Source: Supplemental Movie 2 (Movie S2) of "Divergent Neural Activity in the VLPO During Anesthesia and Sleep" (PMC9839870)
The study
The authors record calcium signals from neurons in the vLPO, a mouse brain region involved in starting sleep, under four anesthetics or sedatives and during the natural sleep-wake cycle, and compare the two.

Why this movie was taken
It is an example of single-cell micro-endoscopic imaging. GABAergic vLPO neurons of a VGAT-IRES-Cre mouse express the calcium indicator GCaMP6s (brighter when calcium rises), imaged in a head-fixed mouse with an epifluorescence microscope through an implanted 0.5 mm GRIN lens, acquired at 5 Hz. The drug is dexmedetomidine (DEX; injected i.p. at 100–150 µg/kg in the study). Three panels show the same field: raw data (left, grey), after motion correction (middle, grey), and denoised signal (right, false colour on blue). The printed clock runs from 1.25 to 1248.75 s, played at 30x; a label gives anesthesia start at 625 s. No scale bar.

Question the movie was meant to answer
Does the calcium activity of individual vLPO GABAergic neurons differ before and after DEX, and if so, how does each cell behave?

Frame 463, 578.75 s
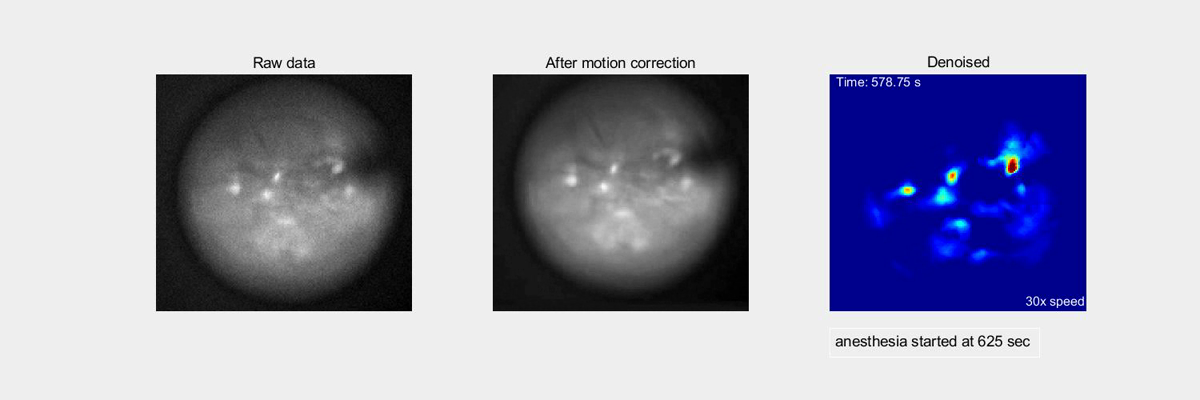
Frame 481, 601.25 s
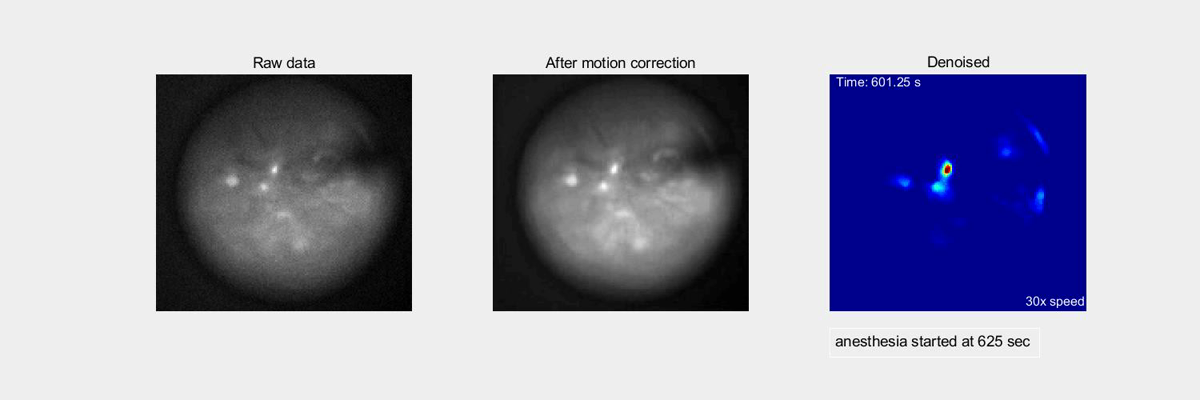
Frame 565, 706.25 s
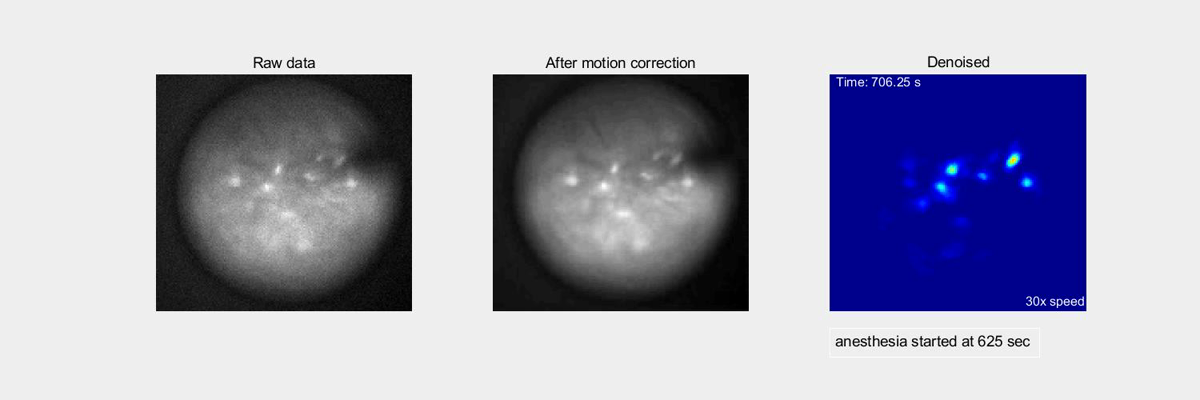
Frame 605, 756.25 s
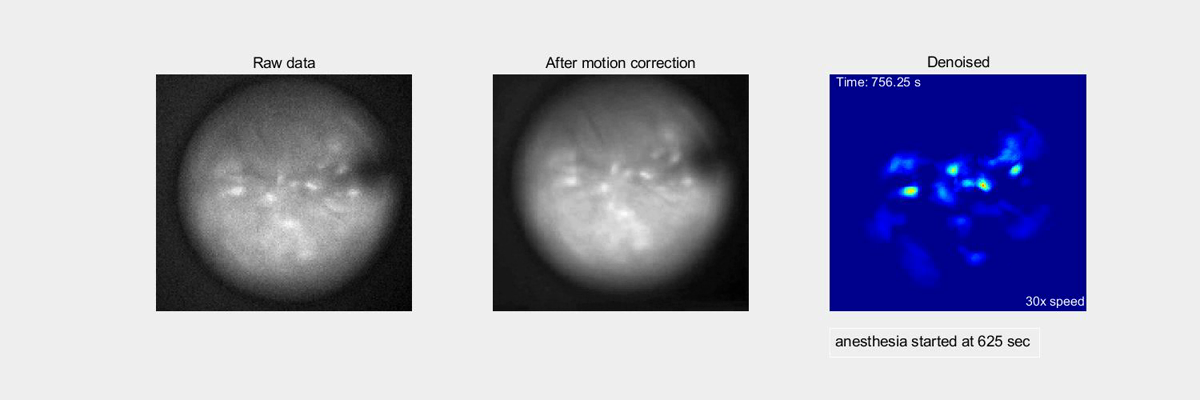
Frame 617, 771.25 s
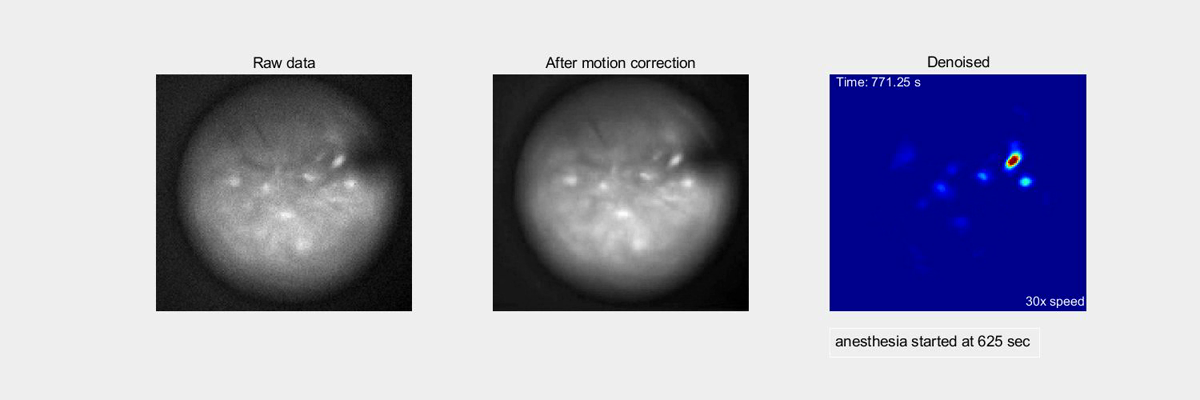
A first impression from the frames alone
A neuron linked to movement before DEX becomes one of the most active cells after the sedative. Frames: this soma is dim for most of the baseline but brightens around the 471 s movement (fading after the tissue is back) and begins to rise at about 576 s, before the tissue shifts at 579 s. After 661 s it bursts for minutes and is still bursting at 1248.75 s, when the field is still. Allowing for displacement, the bright spots at 471, 579 and 771 s fall at nearly the same place, which supports one cell. Knowledge: vLPO GABAergic neurons include sleep-active and wake-active types, and DEX can both disinhibit cells and silence them through α2 receptors. Inference: a cell recruited by arousal or movement and also by an α2 agonist does not fit a simple sleep-active or wake-active label. It may respond to the transition or to sympathetic or autonomic change, or it may begin as an injection response and continue as disinhibition.

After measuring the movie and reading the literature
Rarely active hypothalamic cell bursts under sedative
One brain cell that was almost silent in the awake mouse fired after only two of eight baseline movements, fired strongly around the probable time of injection, and then burst for about eight minutes after the sedative dexmedetomidine.

The movement claim must be narrowed first. This cell responded after 2 of 8 baseline tissue movements, and three early movements as large as the one at 471 s left it at baseline. The mean response is not significant (p=0.125) and the coincidence statistics (p=0.006-0.09) rest on 3-4 onsets. Tests that would settle the cause (EMG, saline, sleep, 5 Hz timing) cannot be run here.

What is seen is one soma, with nearly the same footprint at 471 s and after DEX (r=0.97; mixed, r 0.74-0.85, at 576-584 s). The 471 s event outlasts the displacement and decays as a calcium signal would. The denoised panel is unreliable at movement frames, so I used the motion-corrected one. At 576 s the cell rose one decoded frame before the main displacement, but with 2.5 s sampling this cannot be called premotor. It was mostly quiet from 597 to 656 s, burst in 79% of frames from 656 to 1160 s, fell silent to 1242 s and restarted. The first reader's "still bursting" is therefore a restart.

I infer that 576-616 s is injection handling, because it holds the largest shifts and a sustained offset just before the printed 625 s. The quiet gap then favours two causes, handling and later drug. The paper's own Figure 1 supports this: the population signal jumps at treatment with every drug and with saline. An injection response is thus ordinary in this nucleus.

Within the field, 3 of 4 DEX-rising cells exceed every equal baseline window during 576-617 s and 0 of 6 others do. Against this, c132 does not rise, the cells were hand-picked, and in the calmer 597-617 s only c152 remains clearly raised. An automatic test over 46 sites did not clearly beat baseline windows. Overlap of handling-recruited and DEX-excited cells is a lead only.

The source covers most of the biology: 23% of GABA cells excited by DEX, a silent-then-active trace, 12 of 90 wake-active cells excited and no correlation with sleep modulation. Cells most active in active waking are also known in this nucleus. What remains new is only that one cell shows both an apparent handling response and DEX bursting. I found no injection-aligned single-cell data in the paper, and the other movie has no imaging. This is one case of a published class, in one mouse, with low general interest.

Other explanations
1. Coincidence for the baseline events (~25%): sparse DEX-excited cell whose few transients fell near movement. For: 6 of 8 movements without response, 3-4 onsets, one of them doubtful. Against: p down to 0.006, threshold-dependent; 576 s burst far beyond baseline.
2. Motion, haze or demixing artefact for pre-DEX events (~10%). For: denoised panel at movement frames shows displaced spots and many lit components (2635 px at 471 s vs 1265 quiet); mixed 576-584 s footprints; weaker target and upper effect when large shifts are excluded. Against: 471 s footprint r 0.97, persistence after return, 3 equally large movements that do not light the cell; upper is not a bleed of target (post-DEX r -0.04).
3. Axial focus change for post-DEX bursts (~5%). For: fixed-structure contrast falls 15-20%. Against: repeated return to floor, constant sharp footprint.
4. Post-DEX bursts driven by tissue movement: zero-lag r 0.17, p=0.12, slightly higher (0.30) at +2.5 s; both decline near 1160 s; but bursts at 661-676 and 1243-1249 s in a still field. Not excluded as a minor contribution.

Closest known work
Nearest: PMC9839870 (source, opened). Same: DEX-excited GABA cells, wake-active/DEX-excited cells (12 of 90), population rise at injection with saline. Left as new: both seen in one cell, plus 2 of 8 movement responses.
PMC10179316 (opened, passages): 132 of 303 VLPO VGAT cells wake-active, 116 of these highest in active waking. Differs: no DEX in the passages read.
PMC7907457 (opened, passages; review): mixed sleep- and wake-active preoptic cells; reports that DEX-tagged LPO neurons promote NREM when reactivated. Differs: population tagging.
PMC6868514 (opened, passages): preoptic galanin neurons needed for DEX sedation; lesions, not imaging.
PMC12541345 (not opened, abstract opening only): DEX hypothermia.
No closer paper in checks.

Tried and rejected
Movement tuning: target 2 of 8, p=0.125. c152 3 of 8, upper 2 of 8, c132 and six others 0 of 8, but the threshold is insensitive in active cells; their mean peri-movement responses are not significant either (upper p=0.64, c152 p=0.71), while the big cell dips (p=0.007).
Field-wide prediction of DEX change over 46 sites: rho 0.55 (471-476 s) and 0.37 (594-612 s), against baseline windows alone 0.47 (95th percentile) and 0.63 (max): not convincing.
Post-DEX coupling to shifts: weak. First registration script failed, replaced. 42% of corrected frames contain a pixel >=254 and brightness varies between frames, so amplitudes are relative.
Cannot be run: EMG alignment, vehicle, natural sleep, full-rate onset timing.

